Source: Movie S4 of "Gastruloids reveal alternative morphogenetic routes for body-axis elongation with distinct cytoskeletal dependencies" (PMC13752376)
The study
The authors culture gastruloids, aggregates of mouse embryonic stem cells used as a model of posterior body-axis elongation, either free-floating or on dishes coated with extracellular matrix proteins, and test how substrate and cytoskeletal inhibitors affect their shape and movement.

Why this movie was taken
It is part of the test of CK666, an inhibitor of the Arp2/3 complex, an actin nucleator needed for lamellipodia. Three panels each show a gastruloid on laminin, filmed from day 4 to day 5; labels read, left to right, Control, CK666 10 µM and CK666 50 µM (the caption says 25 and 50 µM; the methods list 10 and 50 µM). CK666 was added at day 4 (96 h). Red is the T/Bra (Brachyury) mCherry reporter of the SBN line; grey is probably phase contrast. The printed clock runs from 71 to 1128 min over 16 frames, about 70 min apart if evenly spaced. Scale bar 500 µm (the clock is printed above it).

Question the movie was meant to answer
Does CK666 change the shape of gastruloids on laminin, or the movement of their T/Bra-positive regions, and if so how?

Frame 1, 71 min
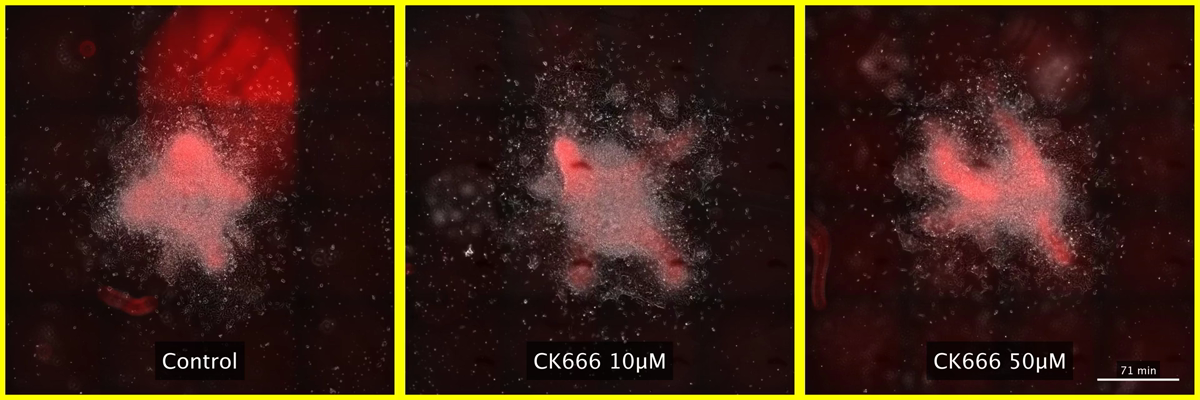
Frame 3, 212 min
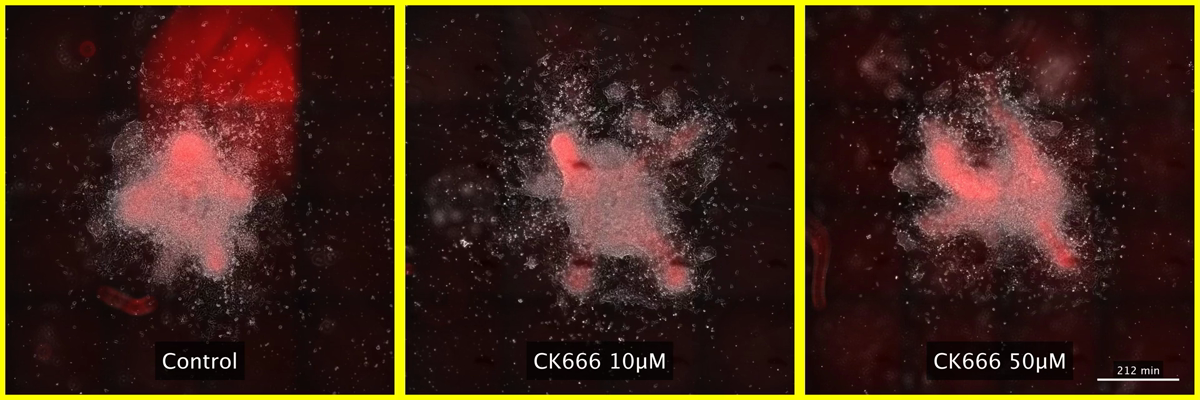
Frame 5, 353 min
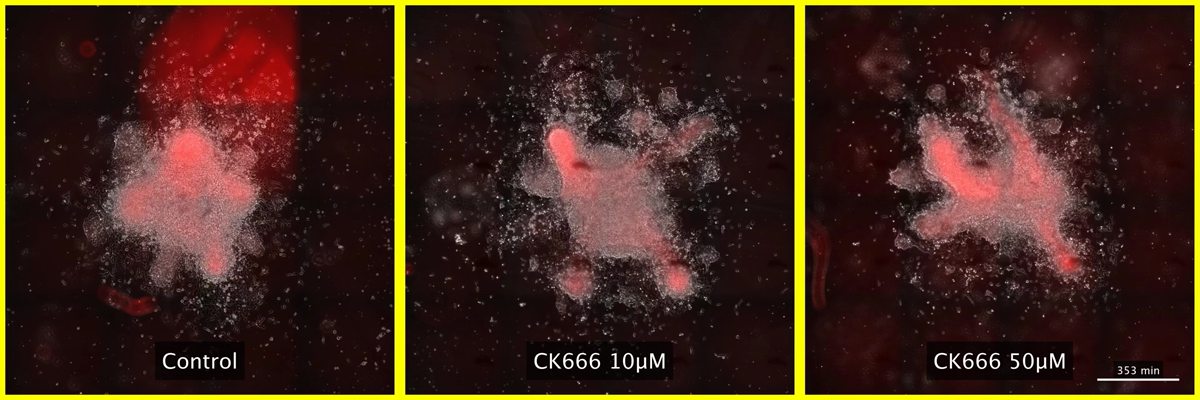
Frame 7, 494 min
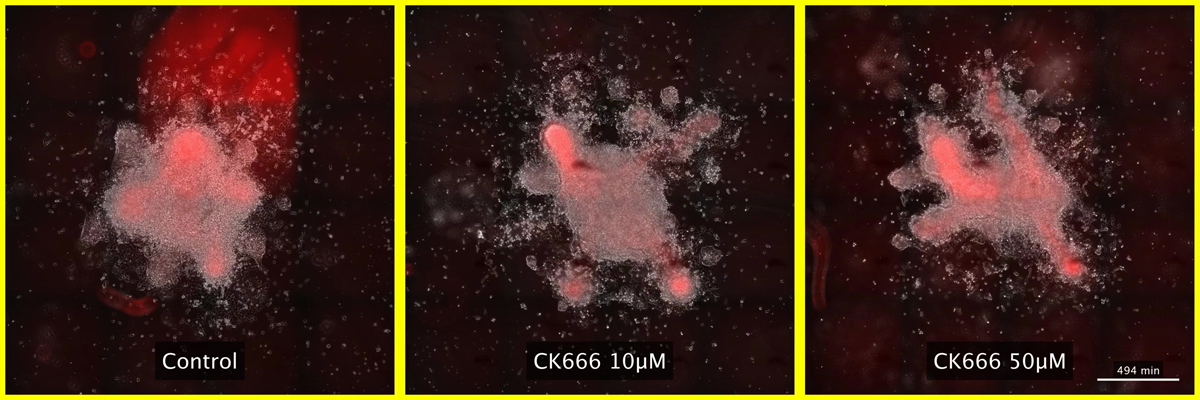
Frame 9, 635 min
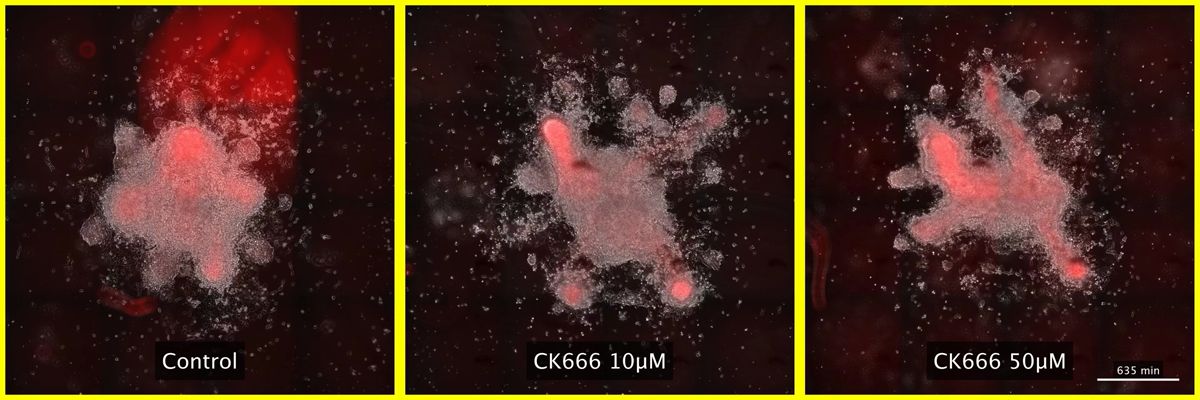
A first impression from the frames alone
A satellite cluster keeps weak T/Bra and appears to concentrate it on its outward side. Seen: a small patch apart from the core carries faint diffuse T/Bra at the start. It compacts into a rounded lobe, and by about 917-1128 min its weak T/Bra lies mainly at the margin facing away from the core. The notes do not describe it. Inference: a group much smaller than the gastruloid may polarise T/Bra by itself or in response to a core-derived cue. An outward focus like that of the main arms would favour a shared radial cue or edge effect. Known: free-floating gastruloids usually gather T/Bra at one pole. The signal is weak, and a hidden thin link to the core cannot be excluded.

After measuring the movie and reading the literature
Small side cluster gathers its Brachyury signal outward
In one small cell cluster beside a mouse gastruloid on laminin, a weak spot of the tail-end marker Brachyury moves to the cluster's outer edge over 18 hours, much as the marker does at the tips of ordinary outgrowths, but only two of the five small marked groups measured do this clearly.

On laminin, mouse gastruloids do not make a single tail. The source paper describes several T/Bra-positive poles at the edge, each moving outward at the head of a cell stream. Does a small outlying cluster beside the 10 µM CK666 gastruloid do something new?

First, what could not be tested: whether the cluster is physically separate, and whether red cells move or the reporter changes. Only a compressed colour composite exists, and no other available T/Bra movie contains such a cluster.

The outward shift itself holds for this one cluster. Its red peak travels about 140 µm from the core. Measured on one side of a tile seam, with background from the same tile, the peak doubles from 17 to 36 levels; the outer third rises from 27.6 to 35.4 and the inner third stays at about 26. Background along the path is flat. Two measurements are less clear: one estimate of the distance from spot to edge does not fall steadily, and a T/Bra-negative island drifts more in centroid than the cluster does.

The start needs rewording. T/Bra is already a central focus in the first frame, not just diffuse signal. I first thought that red along the path to the core stayed above background, but I had used the darker neighbouring tile. With the correct one, no red strand is demonstrated: the path to the finger reaches background by the end, and that to the core is no brighter than T/Bra-negative tissue. The grey image nevertheless looks continuous with the next lobe, and the cluster later fuses with an island.

The best explanation, at about 60%, is a weak local version of the usual outgrowth, with T/Bra at the advancing end. Its 7.9 µm/h is close to three of the other groups and the arm (9.8-12.9), and the lower-left group shows the same change more strongly. The count limits this: only 2 of 5 small groups end clearly outward. Lower right ends centred, upper left ends inward, and a 50 µM lobe shows no trend. A T/Bra-negative island also moves out by about 105 µm. A general radial cue is therefore poorly supported.

Self-polarisation by a separate group remains possible. Confined stem-cell colonies of about this size place T cells at their edge, without bias from neighbours (PMC6176930). Movie S3, without T/Bra, shows an attached stream but no comparable test.

What is left as new is one weak example. Confocal stacks, or replating small T/Bra groups near and far from a gastruloid, would decide.

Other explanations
(a) A physically separate small group polarises by itself, about 15%. For: no red strand is found at the proper background; confined mESC colonies of about the same footprint place T cells at their edge (cluster 31,000-49,000 µm2). Against: grey continuity, a focus already present in frame 1, n = 1.
(b) A core-derived radial cue, about 5%. For: two groups on opposite sides end outward. Against: three of five do not; Blin et al. found no inner/outer bias among neighbouring colonies.
(c) Shape change alone: T/Bra-negative tissue joins on the inner and right side, about 12%. For: visible fusion and mask growth, and the second edge measure. Against: the peak itself travels 140 µm in the image frame.
(d) Optical or display artefact, about 5%. For: tile seam beside the cluster, compression, and an image that sharpens with time. Against: the effect survives on one side of the seam with same-tile background, and the trajectory is smooth.
(e) Local reporter gain at the outer side with little cell movement, about 3%. mCherry is long lived (established knowledge); the flat inner side fits gain outside, and the movie cannot separate gain from movement.

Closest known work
Nearest: PMC13752376 (source, opened), T/Bra at the outward-moving ends of laminin streams; what is left is one outlying, weak group with no red link found. PMC6176930 (Blin 2018, opened by passages): mESCs on 30,000 µm2 discs or ellipses place T+ cells at edge or tips, with no inner/outer bias between neighbours; same scale and edge placement, but micropatterned and without a parent gastruloid. PMC5702072 (Turner 2017, opened by passages): free-floating gastruloids localise T/Bra at one end and can form multiple axes; no substrate or satellites. PMC9033300, PMC12621816, PMC11607688: abstracts seen in search only.

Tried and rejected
Rejected: a faint red bridge as evidence of attachment (wrong-tile background; corrected); shading along the path; grey bleed-through as the whole signal; a shared outward rule for small groups (2 of 5); outward travel as special to T/Bra. The early lateral shift of -21 to 0 µm may come from the seam and is not used. The 50 µM upper-tip track jumped to another peak and was discarded, as were badly started tracks. The control panel was viewed but not measured: bright red debris overlies its top. Six literature searches on related terms found no direct match for outlying T/Bra clusters on laminin, and two more on embryoid bodies and explants did not either, within the openly licensed collection only.

